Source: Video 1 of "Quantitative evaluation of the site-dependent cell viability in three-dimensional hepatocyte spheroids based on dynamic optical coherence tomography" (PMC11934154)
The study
The authors grow spheroids of C3A human hepatocytes in low-adhesion, concave-bottomed 96-well plates and image them repeatedly, without labels, by optical coherence tomography (OCT). They analyse how the OCT signal of each pixel fluctuates over time, as a possible readout of cell activity.

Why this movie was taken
It shows the raw signal before any processing, a real-time OCT intensity view of one C3A spheroid. Grey level is backscattered light; there is no dye or fluorescent marker. The view is presumably a single vertical (x-z) cross-section. The probe sits below the plate; the paper mentions strong specular reflection from the well bottom, which is probably the bright line, though it is not labelled. Seeding number, culture day and treatment are not stated. The paper's dynamic scans ran at about 56 frames per second with 2.53 µm pixels, but this is a screen recording (Bandicam watermark), so its frame interval and scale are uncertain. No clock or scale bar.

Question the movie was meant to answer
How does the OCT intensity fluctuate over time within the spheroid, and does this differ between regions?

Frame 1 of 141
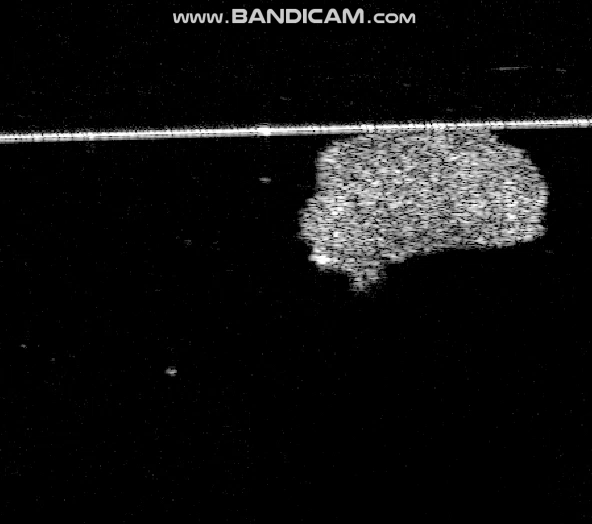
C3A cells, a hepatoblastoma-derived hepatocyte line, have cohered into one compact mass because the low-adhesion well leaves them little to hold but each other; in such cultures, cadherin junctions and actomyosin tension usually pull the aggregate together. Here the tissue rests against what is probably the well floor, the bright line. With the probe below, the tissue farther from that line lies higher in the well. The mass is not yet, or no longer, a smooth sphere: its far surface is concave, with a small lobe projecting from it, perhaps from incomplete compaction or uneven cell loss.

Mitochondria, nuclei, membranes and lipid droplets all scatter light, and their echoes interfere to give the dense grain that fills the section. Each grain sums many scatterers and is not a cell. As motors, cytoskeletal remodelling and thermal motion shift these structures, the grain should flicker, and the experiment asks whether it does so differently between regions. In large spheroids, oxygen and nutrients fall toward the centre, so rim and core could differ.

At this moment scattering tissue occupies the whole section, with brighter patches near the flanks but no clear hollow or distinct core. One frame cannot reveal motion or viability. The few isolated specks in the medium may be shed cells or debris.

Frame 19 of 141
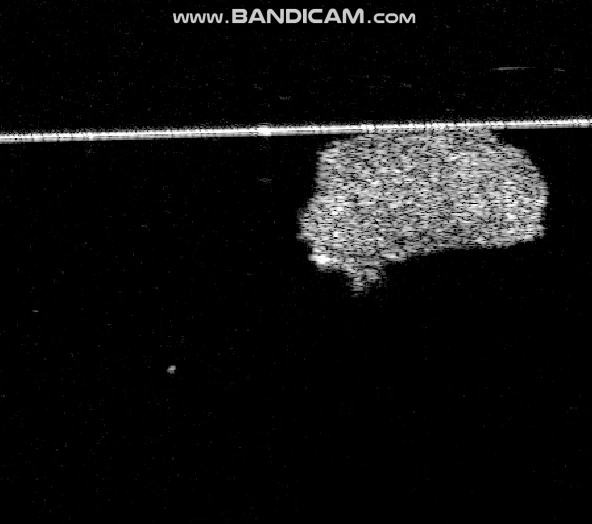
The spheroid keeps most of its internal echoes over this first stretch, so its cells and their larger scatterers are nearly where they were. The recording holds one image through frame 17, and by frame 19 the grain has changed only gently. The change is not even: grain similarity to the first frame is 0.93 in the core but 0.87 in the outer layer, where 1 would mean no change. Organelles moving by a fraction of a wavelength could produce this, and cells at the surface may be more active, better supplied or simply less tightly confined. One comparison is only a hint.

The outline, the concave far surface and the contact with the presumed well floor hold still. The bright patch at the flank near the lobe persists, probably a dense structure.

In the medium, a bright particle stays in the section and moves slightly toward the floor, as a settling cell or clump would. A speck nearer the floor fades, and fainter specks differ, as expected if free particles drift through the section.

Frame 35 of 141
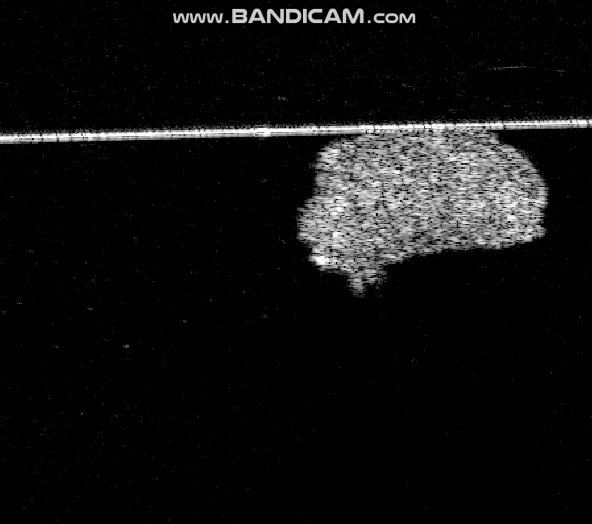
The spheroid's outer layer changes its grain more than its core while the tissue holds its architecture, until a small shift of the whole sample overrides the difference. At frame 33, with the presumed floor back where it was at frame 19, grain similarity to frame 19 is 0.94 in the core and 0.86 in the rim. In the next step it is 0.89 and 0.73. Organelle motion in more active or less confined surface cells would fit. In the last step the floor and tissue move together by about half a recorded pixel, and core and rim fall alike, to about 0.65. That step says nothing about cell activity, and the brighter grains that appear in the flank nearest the floor may come from it.

The compact bright patch beside the lobe stays in place through all this, supporting a dense, slow-moving source such as lipid-rich or condensed dead cells, though OCT cannot say which. The lobe also keeps its position and narrow tip.

The bright particle in the medium approaches the floor and dims by frame 24, which is then held to frame 32. It reappears brighter and higher at frame 33, then vanishes. Settling alone would not lift it again, so a current, a wandering section or uneven recording must also be considered.

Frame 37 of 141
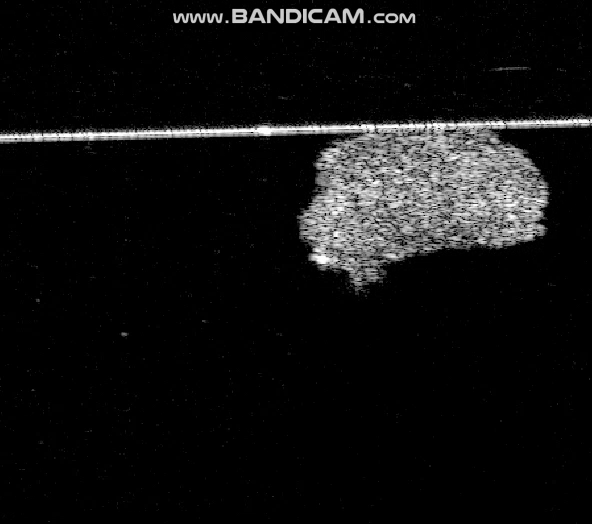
The spheroid's internal scatterers stay nearly in place over the first step: most strong grains survive into the next frame, even though specks in the medium have already changed. Free particles can leave the thin section quickly, whereas organelles are confined by cytoplasm and cytoskeleton, and their cells by neighbours.

Much of the tissue's grain is then redrawn at once, from rim to centre. Motors in separate cells have no obvious reason to act in step, and the presumed well floor shifts slightly too, so a tiny movement of sample or probe, or uneven screen capture, is the likelier main cause.

The dense patch beside the lobe, the lobe itself and the concave surface persist, so the tissue has not visibly remodelled. Because the larger change strikes rim and core equally, it gives no evidence of a difference in activity and instead shows what motion of the whole sample looks like.

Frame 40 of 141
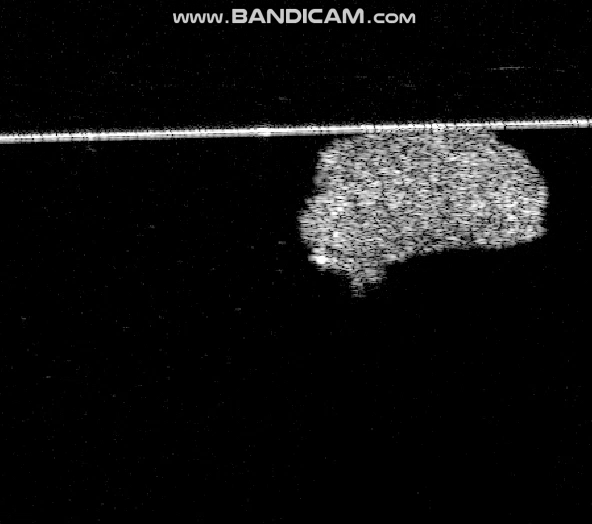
The spheroid's outer layer flickers more than its core in the two gentle steps that open this interval. Grain similarity from frame to frame is 0.91 and 0.93 in the core but 0.86 and 0.83 in the rim, while the presumed floor hardly moves. Organelles shifting within confined cytoplasm could produce this, with rim cells better supplied or less tightly held; dimmer echoes near the surface may also be easier to disturb. Several strong grains survive in both flanks, since an echo dominated by one strong structure barely alters, whereas a sum of many weak echoes is easily rebalanced.

The last step is different. The floor and tissue shift by less than half a recorded pixel, the bright spot on the floor and the faint streak beyond it dim, and core and rim change equally. Sample or probe motion is the simplest cause.

The concave surface, lobe and dense patch hold still, so no cells have visibly moved. The specks in the medium turn over completely, as expected of particles that no tissue holds in place.

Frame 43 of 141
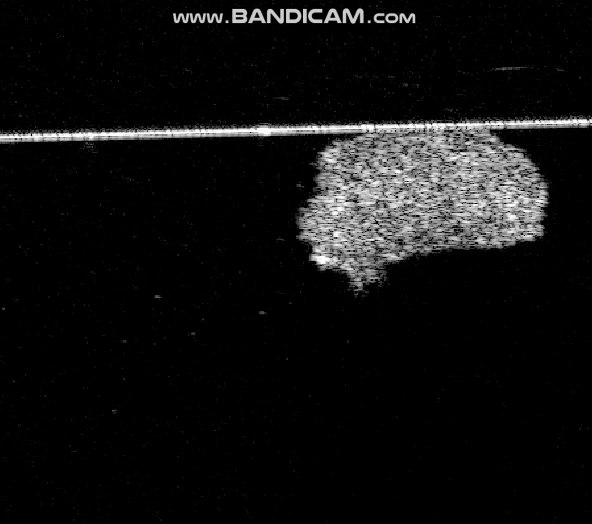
The spheroid keeps its architecture while two kinds of change pass through its grain. After frame 40, which is simply held for one more frame, the first new image alters the outer layer more than the core: similarity is 0.72 in the rim and 0.86 in the core, with the presumed floor in the same place. Organelle motion in rim cells that are more active or less confined would fit. In the last step the floor and tissue shift together by about 0.4 of a recorded pixel, and rim and core are both redrawn, to about 0.65 and 0.62. A movement of sample or probe explains that step better than any cell behaviour. The floor's bright spot and the streak beyond it strengthen again with it.

The dense patch beside the lobe barely changes in brightness or position, although grains at its margin rearrange. Its cells are not dispersing. The lobe and concave surface persist, while different particles appear in the medium.

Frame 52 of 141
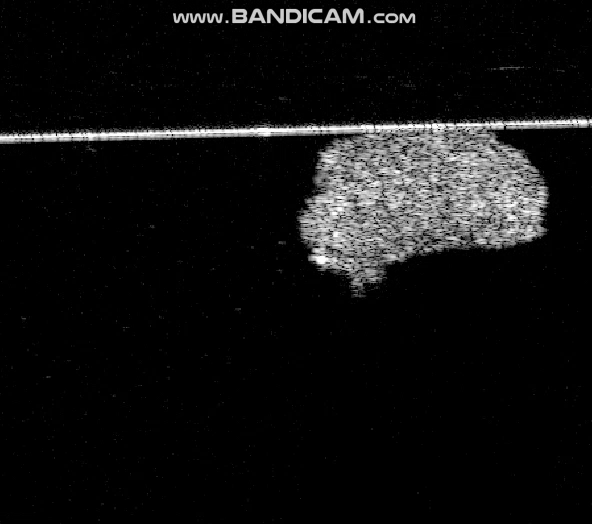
The spheroid shows no lasting change here, and part of what looks like recovery is the same picture shown again. Frame 48 repeats the image of frame 24, and frame 52 repeats frame 40, down to the faint noise in the empty medium. Living cells and free particles cannot restore every echo at once, so the recording is replaying stored images, and the frame order is not a reliable order of events in the tissue. The dense patch therefore gives no evidence of a biological reversal; its brightness varies by only a few per cent.

The regional contrast does not depend on that order. In steps where the presumed floor stays nearly fixed, the core keeps 0.87 to 0.93 of its grain similarity and the rim only 0.70 to 0.84. Organelles in the outer cells may be more active or less confined. Where floor and tissue shift together, the two regions change alike.

The lobe stays attached. In the medium, the bright particle returns at frame 45, moves nearer the floor and leaves again, so it was not permanently lost earlier. A steady speck near the flank in held or repeated images says nothing about how long a particle stays.

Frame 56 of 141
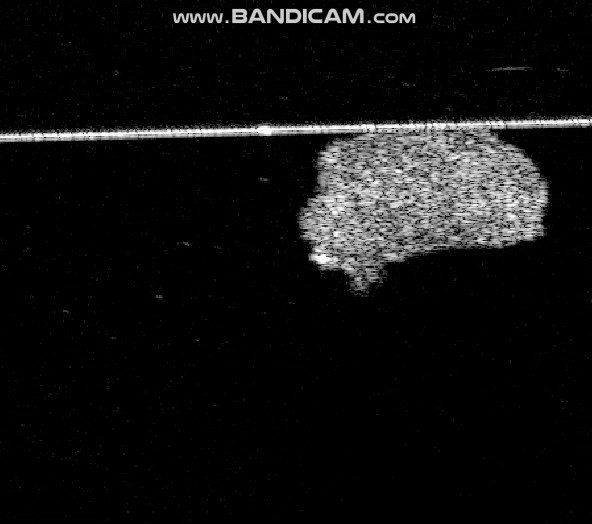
The spheroid has not visibly remodelled, and its stillness at the start of this interval is not a property of its cells. Frames 52 to 54 are one held image, already seen at frame 40, so the surviving grains, the unchanged patch and the particle that stays near the flank carry no information about stability.

The two new images that follow change the tissue together with its surroundings. First the core falls to 0.83 similarity and the rim to 0.74, with a small shift of the presumed floor. Then a larger shift comes with an equal drop in both, to 0.68 and 0.66, while the particles in the medium are replaced. Cells and free particles share no mechanism that would make them change in step, so movement of sample or probe and jumps in the replayed record are the likelier causes. Organelle motion may add to it, particularly in the rim at the first step, but no rate can be read.

The dense patch and lobe stay in place, so there is no sign of cells being shed.

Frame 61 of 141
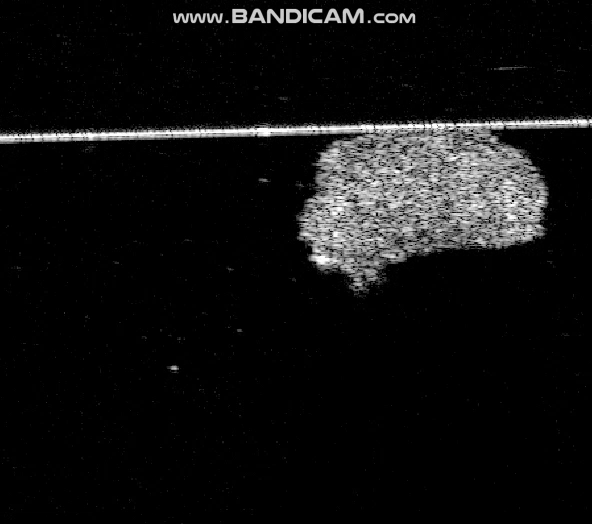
The spheroid's rim again renews its grain faster than its core once the sample is steady. After an initial shift of floor and tissue, three successive steps leave the presumed floor almost fixed, and the core keeps 0.89 to 0.95 similarity against 0.85 to 0.88 in the rim. Outer cells with more active or less confined organelles would give this, though OCT cannot separate metabolism from passive motion. The dense patch and lobe hold their places.

The clearest directed motion is in the medium. A bright particle, perhaps a shed cell or clump of debris, appears well away from the tissue and moves steadily toward the floor over four frames, by far more than the floor itself shifts. With the probe below, that direction is downward, so it is probably settling, though convection could also carry it. Caution is needed because frame 60 repeats the image of frame 18 and frame 61 that of frame 46; the recorded sequence may not be the true one.

A fainter speck between the floor's bright spot and the spheroid's level weakens and returns at nearly the same place. A fixed object or a secondary echo of the spot fits better than a free particle.

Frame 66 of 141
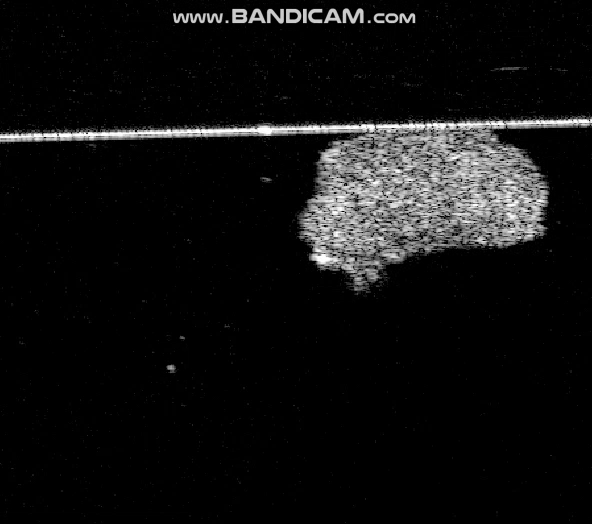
The spheroid's echoes undergo a large change that almost fully reverses, which points to the whole sample moving and returning. Into frame 63 the presumed floor and tissue shift by about 0.6 of a recorded pixel and grain similarity drops to about 0.6 in rim and core alike. After one held frame they shift back, and frame 65 resembles frame 62 closely, at 0.95 in the core and 0.88 in the rim. Organelles in thousands of cells would not retrace their paths together. What fails to return is greater in the rim, which is where real intracellular motion is more likely to contribute.

The tissue's outline, dense patch and lobe persist, so its cells are not visibly migrating, shedding or compacting.

The bright particle in the medium comes nearer the floor, then appears back at its starting height in frame 66. That last image repeats frame 20, so the particle's apparent reversal comes from the order of the recording and does not argue against settling. The speck aligned with the floor's bright spot stays nearly in place, again favouring a fixed object or secondary echo.

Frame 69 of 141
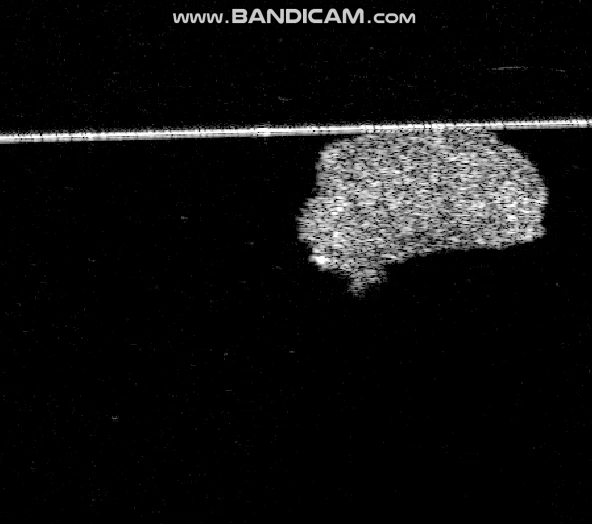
The spheroid is redrawn here mainly by movement of the whole sample. The presumed floor and tissue shift one way, back, and then forward again by about 0.8 of a recorded pixel. That last step leaves only 0.36 of the core's grain similarity and 0.45 of the rim's, the largest change between consecutive frames in the movie so far. Since the core changes at least as much as the rim, cell activity is not the main cause. The floor's bright spot dims in the same step.

The tissue itself keeps its architecture. A bright grain at the base of the lobe, beside the concave surface, changes shape and strength without leaving its place, and the dense patch shrinks only slightly. Cells therefore remain held by their neighbours.

The bright particle in the medium lies farther from the floor at frame 67 and is almost gone at 68. Frame 68 repeats the image of frame 56, and 69 repeats 42, so the particle need not have been carried off by a current. The speck aligned with the floor's spot fades, returns and fades again, partly while that spot stays bright, which weakens a simple secondary-echo explanation.

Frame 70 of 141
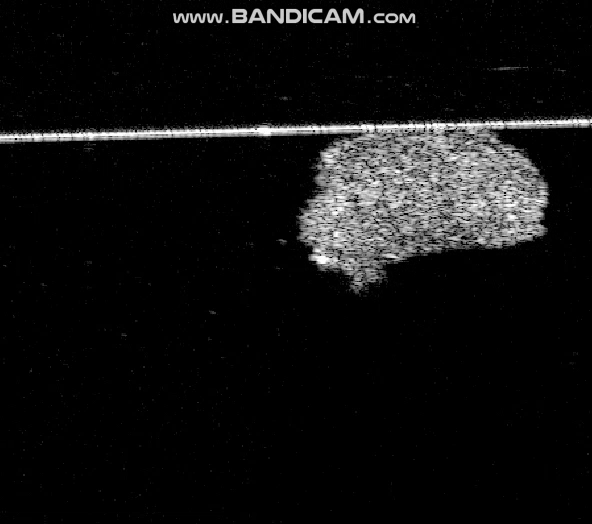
The spheroid's strongest internal scatterers hold their positions over this single step while the weaker grain around them is largely redrawn. Distinct bright grains in both flanks, and one in the middle, reappear almost where they were. This fits dense structures confined within cells that their neighbours hold in place. The weaker grain needs no cell activity to change: the presumed floor shifts by about a third of a recorded pixel, its bright spot recovers, and similarity falls equally in core and rim, to 0.62 and 0.64. Movement of sample or probe is the likelier main cause.

This makes the step a poor test of regional activity. Where the sample stays steady, the rim has changed more than the core; here the common movement hides any such difference.

The grain at the base of the lobe, the dense patch and the lobe all stay put. Most of the brighter specks in the medium are replaced. Because frame 69 repeats an earlier image, that turnover may reflect a jump in the replayed record as much as particle drift.

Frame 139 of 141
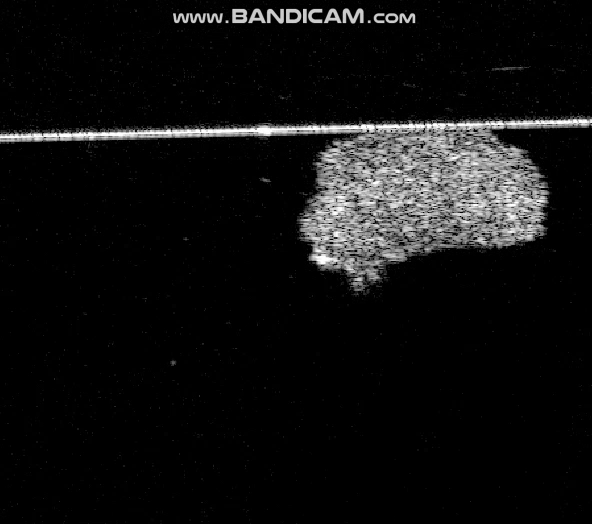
The spheroid's core keeps most of its fine grain across the longest gap so far, while its rim changes more. From frame 79 to 139, with the presumed floor nearly in the same place, similarity is 0.93 in the core and 0.78 in the rim. Even from frame 70 it is 0.86 against 0.65. The inner cells therefore hold many of their scatterers in place, and the outer cells rearrange theirs more, probably through greater organelle activity or looser confinement. In other tumour spheroids a lively rim around a quiet core often marks viable cells around a necrotic centre [PMC8606131], but nothing here reports viability. The gap gives no rate, because stored images keep recurring: frames 72 and 73, for example, repeat frame 40.

The dense patch, concave far surface, brighter flanks, greyer middle and lobe all persist, so the tissue has not remodelled. The lobe's tip looks more notched, within its usual raggedness.

In the medium, what is probably the same particle is present at frames 79 and 139, dimmer and nearer the floor at the end. That fits settling if those two images are in true order. The speck aligned with the floor's bright spot also returns to its old position, favouring a fixed source.

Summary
C3A cells hold one another in a compact aggregate, presumably through cadherin junctions and actomyosin tension, while organelles can move inside them. OCT sums echoes from many such scatterers, so tiny displacements redraw the grain without any cell changing place. From frame 1 to 139 the spheroid kept its floor contact, concave far surface, lobe and dense patch. I saw no spreading, compaction or definite shedding.

The recording does not show a simple run of time. Its 141 frames contain only 81 different images; some are held (frames 1–17, 24–32) and others recur, with identical noise (24 and 48; 40, 52, 72 and 108). Grain similarity does not follow frame order, so no rate can be read.

Two kinds of change remain. Floor and tissue sometimes shift together by up to about 0.8 of a recorded pixel, and rim and core are then redrawn alike (frames 35, 63, 69). When the floor is steady, the rim changes more than the core.

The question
This movie answers the question in part: intensity fluctuates throughout the spheroid, and more in its rim than in its core. With variation tied to floor position removed, the grain varies by about 18–24 grey levels in different parts of the rim and 14 in the core. The rim exceeds the core 1.2- to 1.6-fold even among grains of equal brightness, and its grain is less persistent at every height compared.

A particle in the medium offers an independent ordering. Among images with matching floor position, those with the particle at similar heights agree at 0.87 in the rim and 0.92 in the core. When its heights differ most, the rim falls to 0.74 and the core only to 0.88. Slow change is therefore concentrated in the rim.

More active organelles in better-supplied outer cells could explain this. MCF-7 spheroids show a lively rim around a quiet, probably necrotic core [PMC8606131], but by one measure HT-29 spheroids show the reverse [PMC10505213]. Looser cells, or slight bending or rotation at the surface, remain alternatives. A fixed spheroid, evenly timed raw data and live–dead staining would separate them.

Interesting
1. The dense patch beside the lobe persists in frames 1–139, and its mean brightness varies by only a few per cent, although its centre saturates the display. Lipid-rich or condensed dead cells could scatter this strongly. I am confident it persists, but not of its identity. BODIPY and propidium iodide staining, registered to OCT, would help separate these.

2. The aggregate has a broad floor contact, a concave far surface and a lobe, rather than a spherical outline. Incomplete compaction, fusion of smaller aggregates, cell loss or some adhesion to the well could produce this. The shape is clear in this section; its cause is a guess. Volume imaging over days, gentle well agitation and a myosin inhibitor such as blebbistatin would test these possibilities.

3. The recurring particle probably drifts steadily along the depth axis. Sorting images by its height also sorts the tissue's slow change, while its apparent reversals, as at frame 66, come from repeated images. Settling toward the floor is the natural direction, but the movie cannot prove which way time ran. It could be a shed cell or debris. Original time stamps, volume tracking and a viability dye would test this.

